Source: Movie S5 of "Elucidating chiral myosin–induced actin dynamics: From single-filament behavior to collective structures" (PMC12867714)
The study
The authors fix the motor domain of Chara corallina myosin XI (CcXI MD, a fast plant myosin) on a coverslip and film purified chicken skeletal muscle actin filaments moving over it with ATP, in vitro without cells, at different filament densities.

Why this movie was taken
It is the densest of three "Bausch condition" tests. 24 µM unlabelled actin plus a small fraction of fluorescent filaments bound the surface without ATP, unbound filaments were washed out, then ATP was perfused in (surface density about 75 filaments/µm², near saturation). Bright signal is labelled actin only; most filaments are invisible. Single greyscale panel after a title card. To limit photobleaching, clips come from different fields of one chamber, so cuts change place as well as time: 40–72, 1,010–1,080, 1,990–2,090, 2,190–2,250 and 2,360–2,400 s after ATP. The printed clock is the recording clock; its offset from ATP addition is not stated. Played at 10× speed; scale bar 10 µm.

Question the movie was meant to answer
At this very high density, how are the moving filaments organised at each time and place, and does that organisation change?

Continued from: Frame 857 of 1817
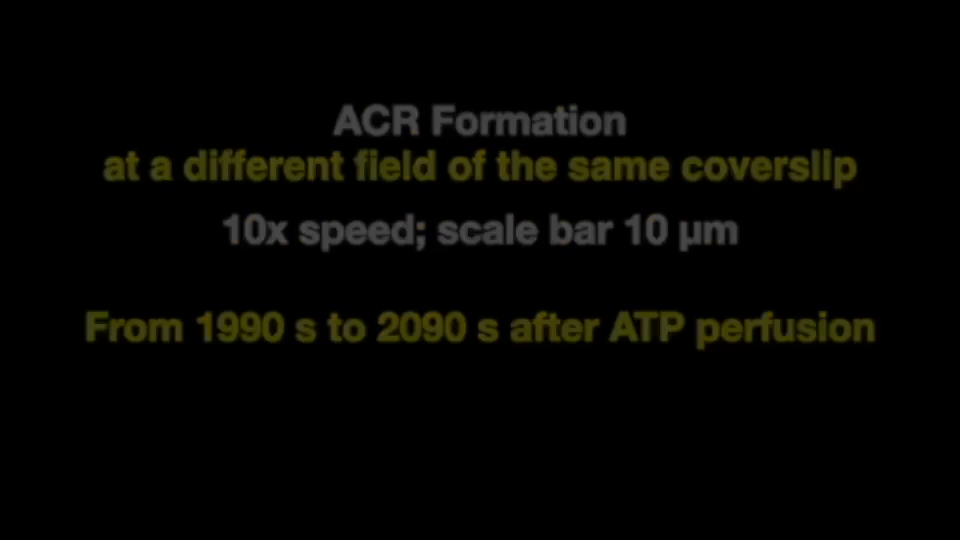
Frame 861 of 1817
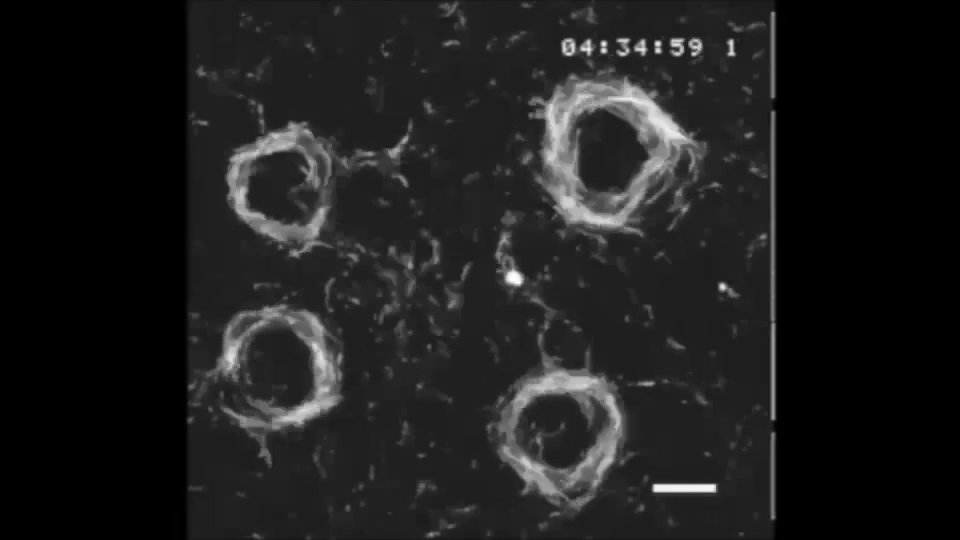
Myosin-driven actin in this field has gathered into four separate rings, so its order is now closed and local instead of a field-wide stream. Each ring is about 16–24 µm across, with a wall several µm thick in which most labelled filaments lie along the circumference. The rings are already built as the clip opens, so their origin is unseen.

The walls are far wider than the roughly 4 µm arc of the lone curling filament. That fits crowded neighbours holding each other to a gentler shared curve, and the similar sizes suggest a preferred curvature, though four rings are few. A closed path probably also traps filaments: those in the wall keep meeting aligned neighbours, while the centres and the ground between rings hold only scattered short tracers.

Loose filaments fan from the largest ring's outer edge and could be joining or leaving. One view cannot show circulation or its handedness, so chirality remains untested.

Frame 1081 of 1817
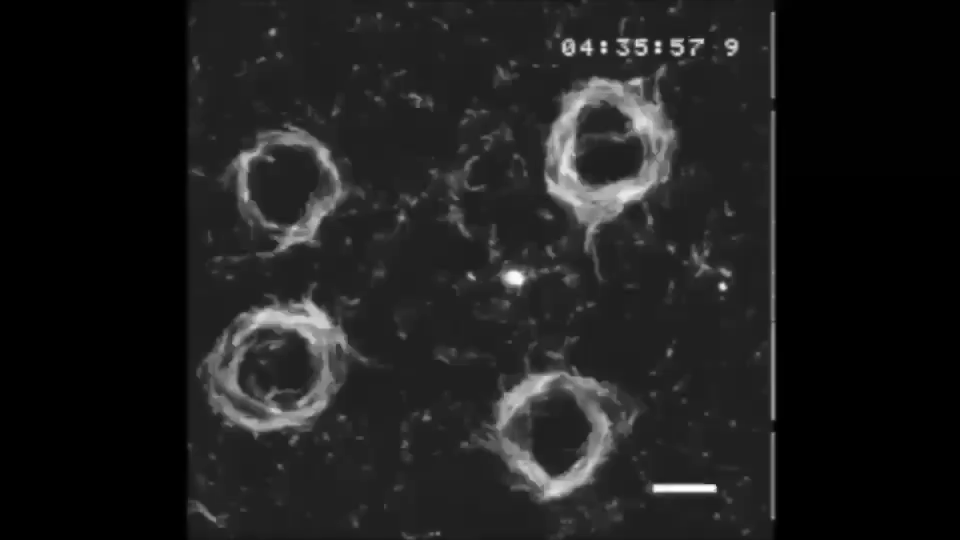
The four actin rings hold their places for 59 s while the filaments in their walls circulate, and all four turn clockwise as displayed. Wall strands advance around the circumference at about 3.3–3.5 µm/s, the speed of the earlier stream, so each filament that stays in its wall makes roughly four laps here. Any counter-rotating minority is small. Relative to the stuck bright spot, the rings shift by only a micron or two, so fast one-way circulation keeps the collective structure at one spot.

The shared handedness is what the clockwise curling of lone filaments predicts; chance collisions would be expected to give rings of both hands. The wall's centre line has a radius of about 7–10 µm, two to three times that of lone filaments in the study's sparse field, so neighbours probably hold each other to a gentler curve.

The rings also remodel unevenly. The largest loses its flared side and narrows from about 24 to 21 µm, losing roughly a tenth of its labelled signal, while the ring with the busiest interior broadens, thickens its wall and gains about a third. Capture and escape of filaments probably both occur: late on, strands span the largest ring's interior and a tail extends from its outer edge. The rings are maintained here rather than seen forming.

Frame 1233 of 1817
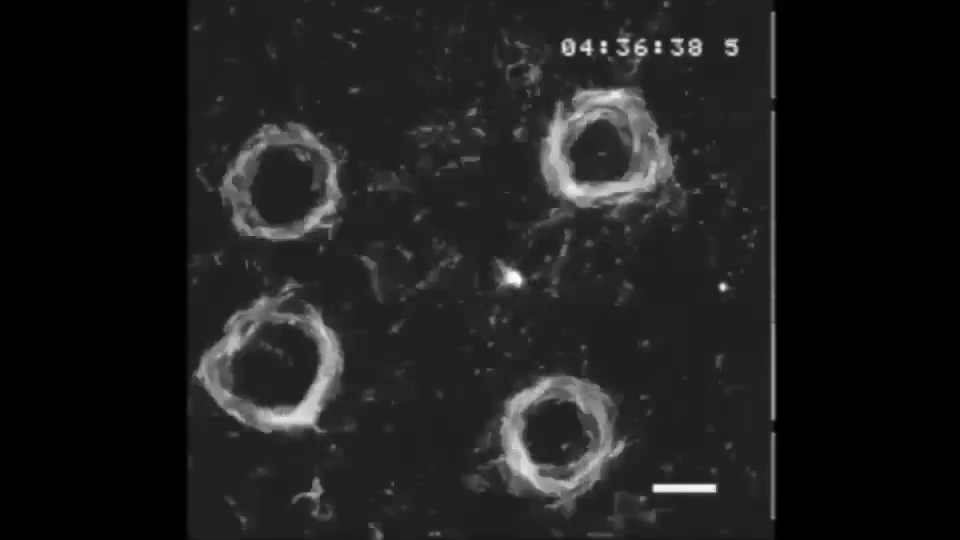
The four actin rings keep their places and keep turning clockwise as displayed for another 41 s, at about 3.3–3.5 µm/s, so ring position and handedness are far more stable than ring shape. At that pace a filament makes roughly three laps, so each ring is a standing traffic pattern rather than a fixed object. None reverses, stalls or opens, as expected if every filament in the wall carries the same turning bias.

The diamond-shaped ring rounds up within about 15 s, and its open centre narrows. The ring with the busiest interior clears its centre, thins its wall and bulges to one side. Such corners probably arise when a group of filaments briefly runs straight before neighbours and the turning bias bend it back. The largest ring loses its tail and spanning strands, and roughly another eighth of its labelled signal, so those strands were probably passing traffic.

Loose tracer clusters between the rings, including small loops, come and go without growing into a fifth ring. This clip therefore shows upkeep rather than formation.

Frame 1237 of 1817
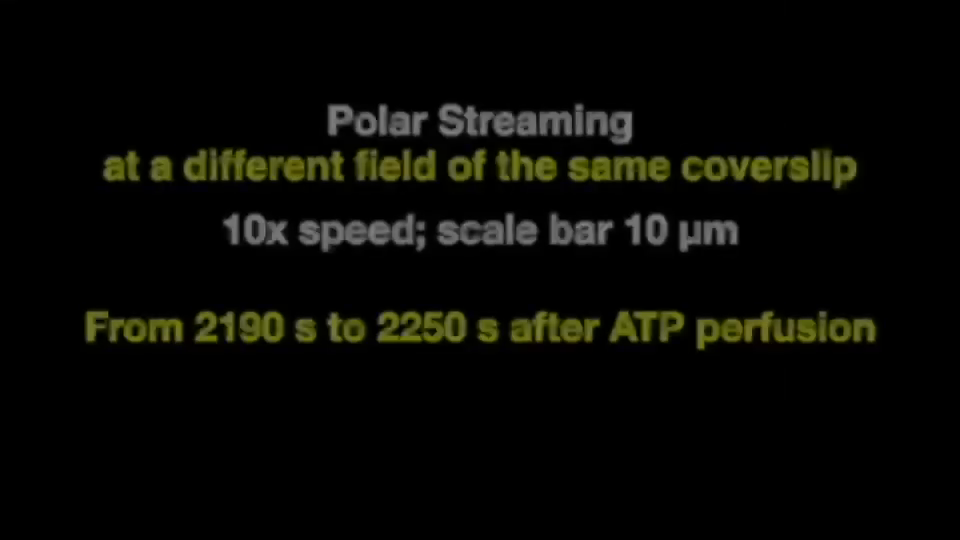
The actin is out of view behind a card, so its order has not visibly changed; the ring clip ended with all four rings still turning clockwise. The card gives the authors' reading of another field, 2,190–2,250 s after ATP, as "polar streaming" again.

If that holds, rings are not a stage the whole chamber reaches together: a stream would be running 100 s after four rings were turning over elsewhere on the same coverslip. Streams and rings could then be alternative states of the same motors and filaments, with local crowding or collision history deciding which one a patch adopts. Rings might instead open back into streams, but the change of field means these clips cannot distinguish the two.

The next stream's shape should help. If it bends steadily clockwise with a radius near the rings' 8–12 µm, it could be closing into one; a broad, nearly straight stream would suggest that crowded neighbours can override most of the turning bias.

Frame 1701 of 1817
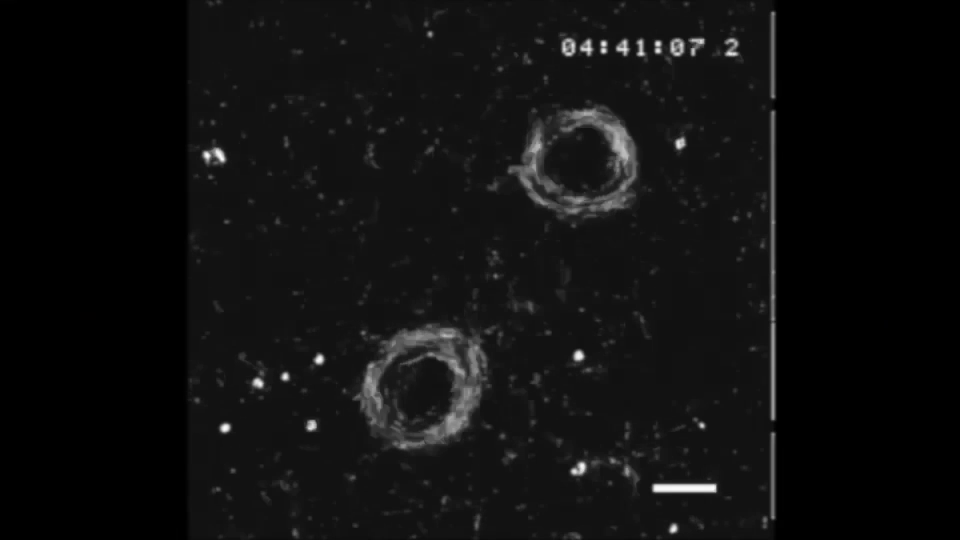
The myosin-driven actin runs as a broad polar stream in the 2,190–2,250 s field, so one-way flow persists on this coverslip after rings have formed elsewhere. A band roughly 50–60 µm wide, densely packed with labelled filaments, crosses the field at about 3.1 µm/s. Little counter-movement is detectable, and stuck spots stay put. It opens loose and tangled at its leading side and becomes better aligned as denser parts arrive. Late in the clip its rear enters and sweeps through, leaving almost nothing behind, so the filaments travel as a bounded flock.

The stream bends clockwise as displayed, the same hand as the rings, and its mean heading swings about 20° that way during the clip. Its radius is on the order of 100–200 µm, more than ten times that of the rings, so a wide crowd probably averages out most of each filament's turning bias. It leaves the field without closing into a ring.

Another card then introduces a new field at 2,360–2,400 s, where two separate rings are already built. They are about 18–20 µm across with walls of 3–5 µm, within the earlier rings' range, which supports a preferred curvature. Outside the walls, labelled actin is mostly sparse specks; rings probably retain what they capture, and longer filaments, which touch more neighbours, may be held best. The opening view alone cannot show which way these rings turn.

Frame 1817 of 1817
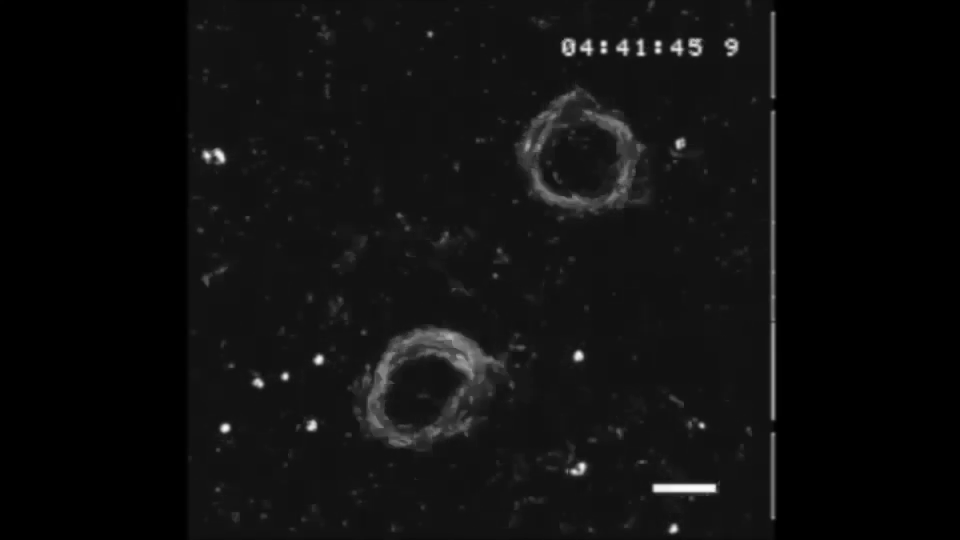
The two actin rings hold their places for 39 s while their walls circulate clockwise as displayed at about 3.5 µm/s, the same hand and speed as the four rings of the earlier field. A filament makes roughly three laps, yet the labelled signal in each wall fluctuates without a steep loss. Escape is therefore probably slow, or balanced by capture, even in these sparser labelled surroundings.

One ring becomes angular, rounds up within about 12 s, then thins and throws out a pointed corner. The other starts with an inner lane separated from its outer wall; the gap closes, leaving an oval centre and a new spur outside. Filaments probably overshoot curves or change lanes, then neighbours and the turning bias restore the shape.

Across the movie, order ranges from a straight shared axis to gently curving one-way streams to tight local rings. All six rings turn clockwise and both streams curve clockwise, so a single bias built into how this motor drives actin probably runs through them, with crowding setting how tightly it can act. Because every cut changed field, no stream was seen becoming a ring.

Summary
Surface-bound Chara myosin XI motor domains use ATP to slide actin filaments along their own axes. At 40–72 s, filaments shared a nearly straight axis across a field about 90 µm wide and glided at about 2.1 µm/s. About 96% of matched labelled filaments went one way and a scattered minority the other. At 1,010–1,080 s, another field held a bending one-way stream about 40 µm wide moving at about 3.3 µm/s. In its sparse wake, filaments ran both ways and turned sharply, one past 180°. At 1,990–2,090 s, four rings 16–24 µm across stayed in place for about 100 s while their walls circulated clockwise as displayed at about 3.4 µm/s. At 2,190–2,250 s, a dense one-way stream 50–60 µm wide crossed a further field at about 3.1 µm/s, curving gently clockwise. At 2,360–2,400 s, two rings 18–20 µm across also turned clockwise in the last field. A clockwise bias in how this motor drives actin probably bends every pattern, while crowding limits how tightly. No ring was seen forming.

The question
Largely yes, as differences between fields. Organisation goes from a straight shared axis (frames 305–421) to a curving stream (545–737), four rings (861–1233), another stream (1357–1577) and two rings (1701–1817). Both streams are polar: filaments inside them, and their rears, advance one way. The first clip, titled nematic, does contain two-way traffic along one axis, but opposing labelled filaments are only about one in 25, so its labelled actin is already strongly polar. All six rings turn clockwise. A stream appears after rings in time, so the order of clips is not a simple one-way sequence for the whole chamber. Because every cut changes field, a nematic-to-polar-to-ring transition in one patch is not shown.

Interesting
1. The same turning hand appears at every scale, but the radius grows with the crowd: about 2 µm for a lone wake filament (733–741), 7–10 µm for ring walls, and 100 µm or more for streams. In the study's sparse field, more than nine in ten filaments also curve clockwise, with a radius of about 3 µm. Neighbours may restrain a sideways push from each motor stroke. Confidence is high for handedness, moderate for the mechanism. Test: measure radius against density, and compare motors whose lone filaments run straight.

2. The first field was already about 96% one-way at 40–72 s, yet slower (2.1 µm/s) than the later streams and than sparse filaments (about 3.2 µm/s). Packed neighbours may slow gliding, and perfusion flow may have selected the direction. Confidence is high for the measurement in this one field, low for the cause. Test: film several fields from the moment ATP arrives, reverse the perfusion direction, and label both filament ends.

3. Rings stay put while their filaments lap them several times, and labelled signal shifts unevenly between rings, with mostly short tracers outside. Rings may selectively retain long filaments and exchange others. Persistence and circulation are well supported; selective retention is speculative. Test: photobleach part of a wall, and add length-sorted, differently labelled filaments.

